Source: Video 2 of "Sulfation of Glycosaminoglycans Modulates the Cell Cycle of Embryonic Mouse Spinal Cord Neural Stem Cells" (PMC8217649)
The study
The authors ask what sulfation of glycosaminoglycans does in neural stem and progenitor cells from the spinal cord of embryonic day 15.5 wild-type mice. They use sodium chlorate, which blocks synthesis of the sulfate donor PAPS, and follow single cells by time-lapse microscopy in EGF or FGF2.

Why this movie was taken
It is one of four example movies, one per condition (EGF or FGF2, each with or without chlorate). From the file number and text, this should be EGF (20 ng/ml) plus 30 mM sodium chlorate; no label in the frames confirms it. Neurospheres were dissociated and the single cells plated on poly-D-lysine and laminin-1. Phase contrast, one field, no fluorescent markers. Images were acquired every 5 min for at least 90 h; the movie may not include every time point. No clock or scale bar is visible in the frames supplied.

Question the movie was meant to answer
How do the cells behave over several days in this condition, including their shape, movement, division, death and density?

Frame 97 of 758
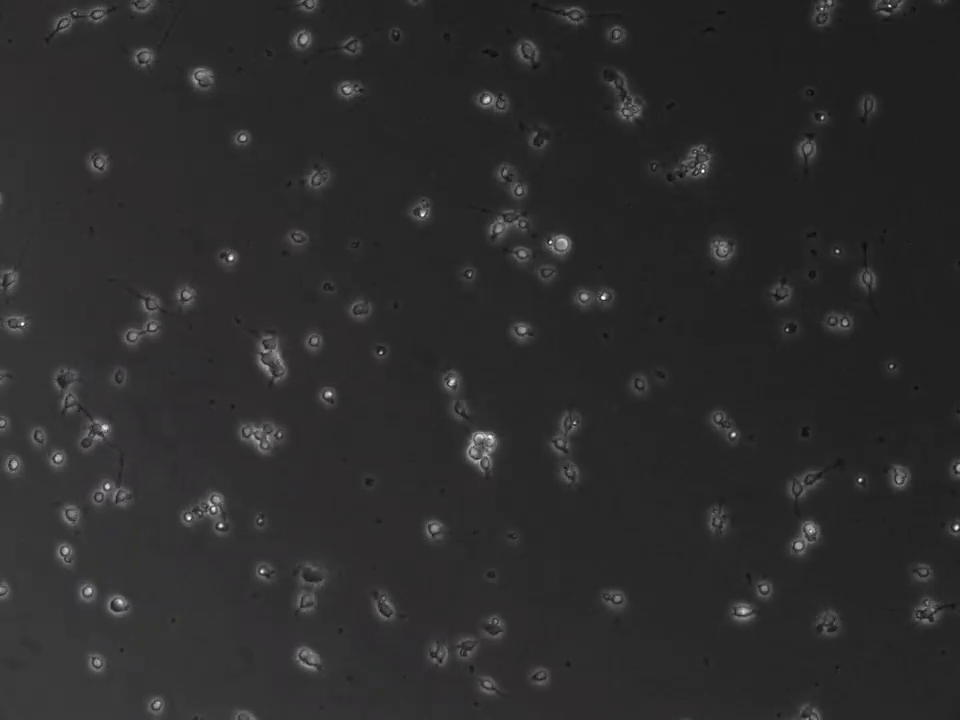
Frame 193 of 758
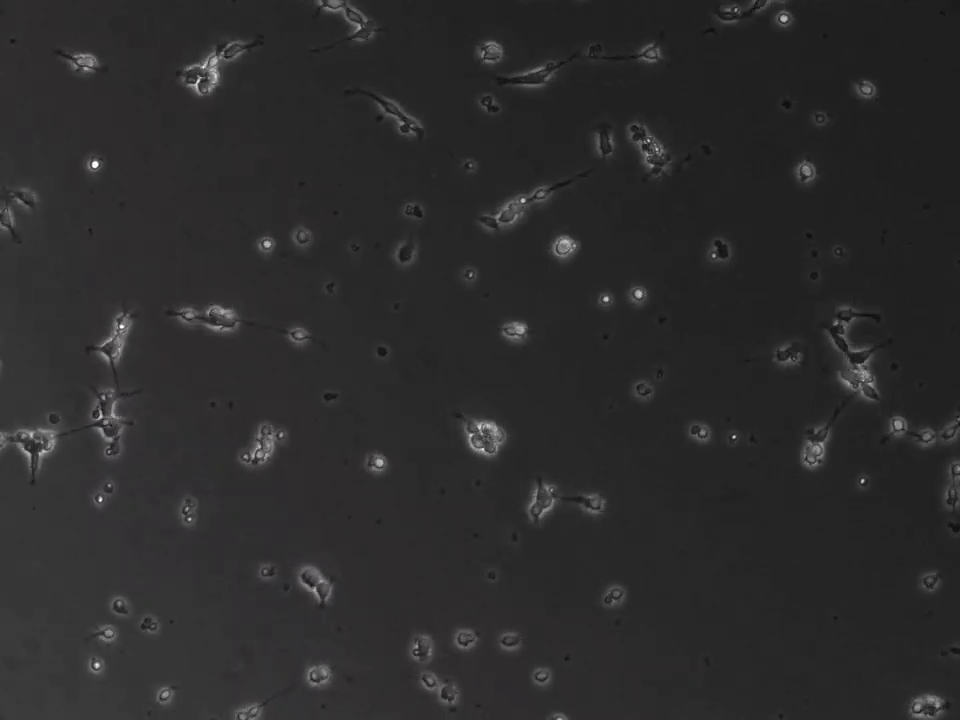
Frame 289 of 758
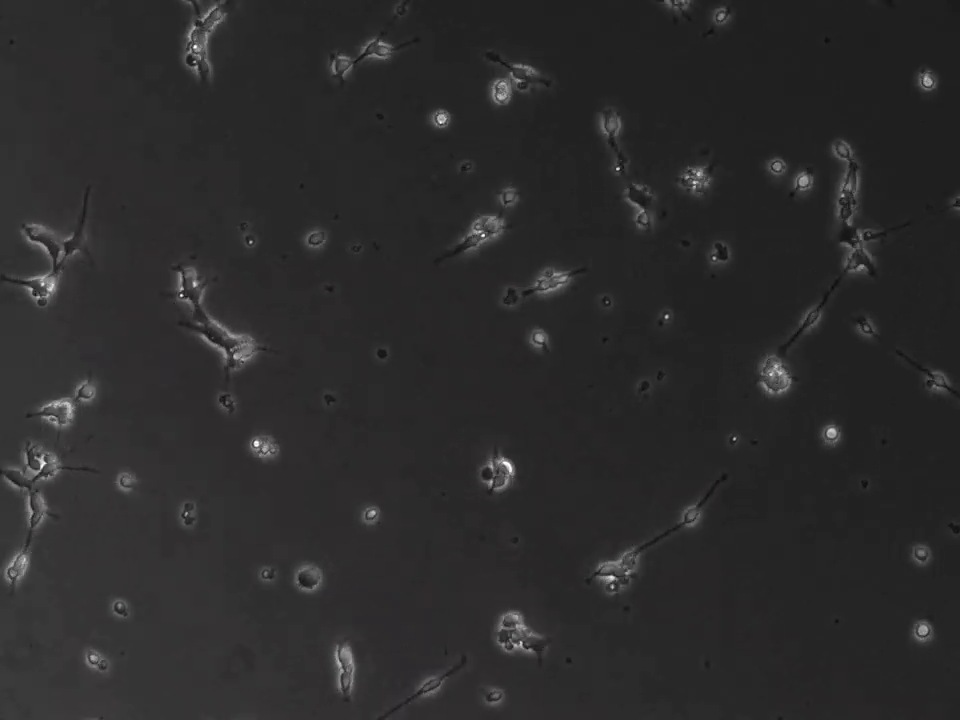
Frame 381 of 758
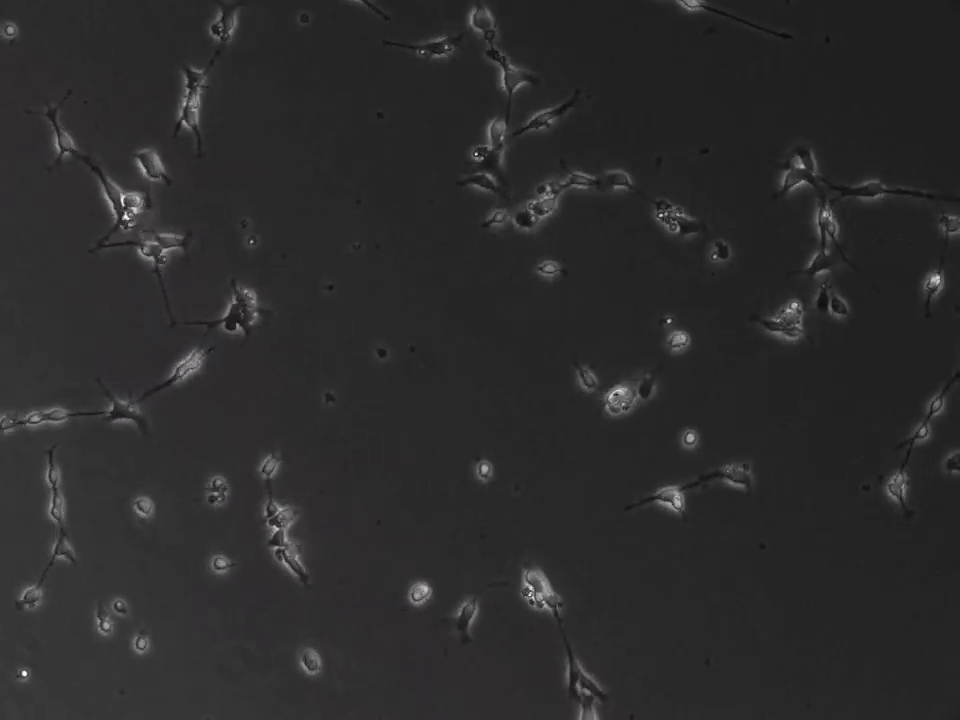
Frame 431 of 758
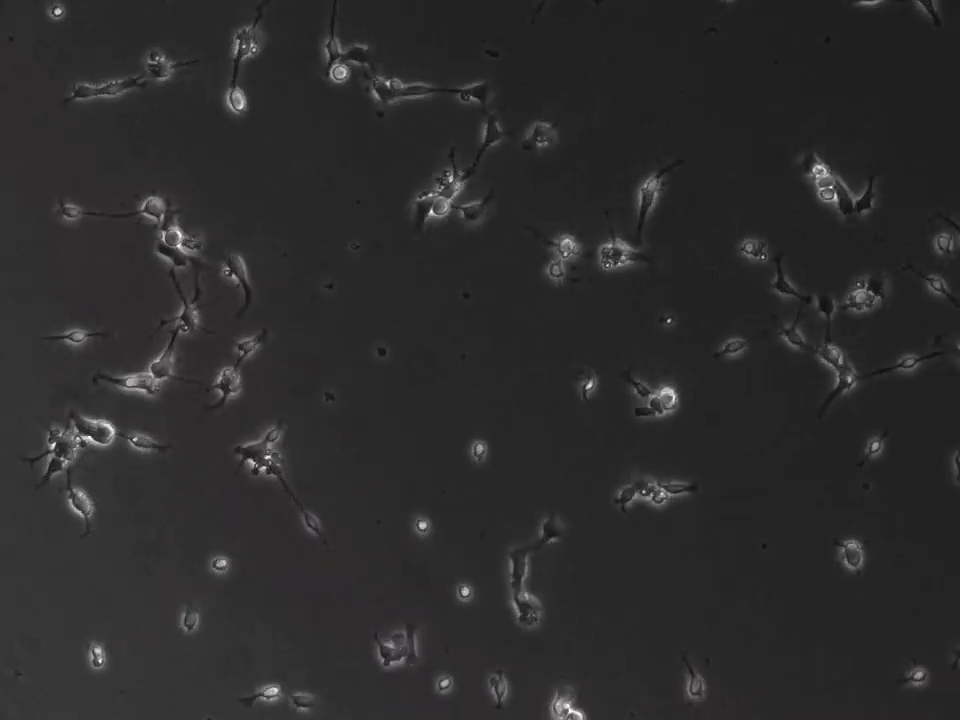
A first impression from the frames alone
A stationary cluster is contacted and left behind, then apparently carried off once it is small and granular. Seen: several small round cells sit together almost without moving for many hours. A chain reaches them around frame 130 and another chain cell around frame 238. Both times the cluster stays. The cluster shrinks and becomes granular with a bright body (frames 281-303). At frame 325 the end of a chain lies at its site, and at frames 346-381 a similar granular mass moves with the chain cells, progressively away from that site. Inference: removal may depend on a change in the target, such as death-associated surface signals or loss of anchorage, and not on contact alone. The notes describe debris transport but not this contact, release and later pickup. Established: dying cells expose ligands that neighbours can bind or engulf. Simple detachment would also make the cluster easier to drag. The identity of the mass between frames 303 and 346 is inferred.

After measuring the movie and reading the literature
Crawling neural progenitors carry off a dead-looking cell clump
A clump of cells in a mouse spinal cord progenitor culture first exchanged cells with the crawling cells around it, and its granular remains were then carried off by the next cell to arrive, as happened to 16 other dead-looking bodies followed in the same movie, 12 of them at the first touch seen.

No marker of death, adhesion or uptake exists in this movie, so why a body is picked up cannot be tested. What can be tested is what happened to the cluster.

The cluster, its shrinkage and its removal are real. The two earlier 'visits' are not what they seemed. At frames 107-117 a chain cell steps onto the cluster, then two cells stand back toward the chain and the cluster is smaller (median area 1722 to 1330 px). I read this as a cell being recruited, though compaction is possible. At 191-195 a rounded pair joins, and at 209-237 a cell grows a process and walks out of the cluster. The residue is then a different object, granular and rearranging, and it wanders where the earlier cluster was nearly still. The next cell to arrive, at 321-323, covers it and leaves with granules attached. It goes down, then returns to the chain at 349-351. After about 353 its load mixes with other debris, so the mass at 381 cannot be assigned.

For this one cluster, then, the early contacts are no control for the late one, and dependence on a change in the target is not supported.

I then followed 18 other bodies in the movie. Twelve were gone with the first contact seen, four were touched, left, and gone after a later contact, and two were unclear. The four matter, because they show that the sequence the reader proposed does occur. Three of the four already looked dead at the failed contact; two changed appearance before the later one and two did not. This fits a change in the target, a loosening hold or plain chance about equally. My own idea that flat dark remnants are stuck down failed: one was lost at a second contact and four at the first. The sample was drawn mostly from tracks known to be lost, so it gives no rate. Similar carrying occurs in Video 1 (7 of 45 track ends shown); Videos 3 and 4 are too coarse.

The condition is doubtful. The main text makes this movie chlorate plus EGF, but the supplementary legend calls M2 an untreated FGF2 control, and the lineage-tree movies match that legend. No link to sulfation should be drawn.

The paper's time-lapse figures do not show carriage. Gathering of corpses by stem-cell-derived astrocytes is published. This is ordinary debris handling, with a caution for counting deaths by disappearance.

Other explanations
(1) A change in the target, such as death-associated surface signals, permits pickup: about 15% as the controlling factor. For: 2 of 4 left-then-taken bodies changed appearance in between (59, 72), and the cluster became granular before pickup. Against: 3 of 4 (59, 83, 84) already looked dead at the contact that failed; 2 of 4 showed no clear change; the cluster's early contacts involved a mixed clump with live cells. Surface signals are invisible here.
(2) Loosening from the substrate over time, or chance/grip of each visitor: about 40%, not exclusive with the best explanation. For: residue wanders more before pickup; item 83, a flat dark remnant, survives being covered and is gone after a later contact; items 18, 36 and 40 shift or vanish with no cell seen beside them. Against: flat or dark remnants 46, 54, 73, 86 go at the first contact seen. Adhesion strength was not measured.
(3) The residue held a live cell or phagocyte that joined the chain cell: about 25%, not exclusive. For: continuous rearrangement at 251-317. Blebbing would look the same.
(4) Artefact: under 5%. Whole-field vertical jitter of a few px, but fixed spots stay while the mass moves.

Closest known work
Nearest, PMC3312890 (opened by keyword): time-lapse of cultures differentiated from E14 mouse cortical stem cells; processes adhere to dead cells and gather them, often attached first and engulfed later. Differs: collectors are non-migrating astrocytes after scratch injury, engulfment proven by confocal and electron microscopy. Left as new here: only that undifferentiated-medium, migrating spinal cord progenitors carry such bodies, sometimes after an earlier contact that left them.
PMC9537123 (opened by keyword): neural stem cells, among other stem cells, phagocytose apoptotic fragments; no contact-by-contact record.
PMC6078350 (opened by keyword): same laboratory, cells and imaging; counts deaths; no carriage in passages read.
PMC5712531, PMC11390485 (not opened, abstracts only): corpse clearance by non-professional cells and by stem cells.
Ginisty 2015 (protein S and neural stem cell phagocytosis): seen only as a reference; a search did not return it.

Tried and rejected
My earlier idea that flattened dark remnants are stuck down and left: rejected, since item 83 was also gone by 433 after a second contact and 46, 54, 73, 86 were lost at the first. Automatic contact scores include cell dimming, division-like shape changes and later passers-by, and missed item 30's contact at 139 and item 83's at 383-389, so outcomes were scored by eye. Many of the 87 track ends in a check were tracker breaks. The centroid tracker locks on to the visiting cell at contact (117-133, after 323), and the fixed-spot template match is poor (about 0.3) before about frame 110, so those positions were not used. The Video 1 survey used the first 330 kept frames and displayed 45 of 109 candidates. Needed and impossible here: death and uptake markers, adhesion measurement, an unbiased contact-by-contact rate for live versus dead targets.

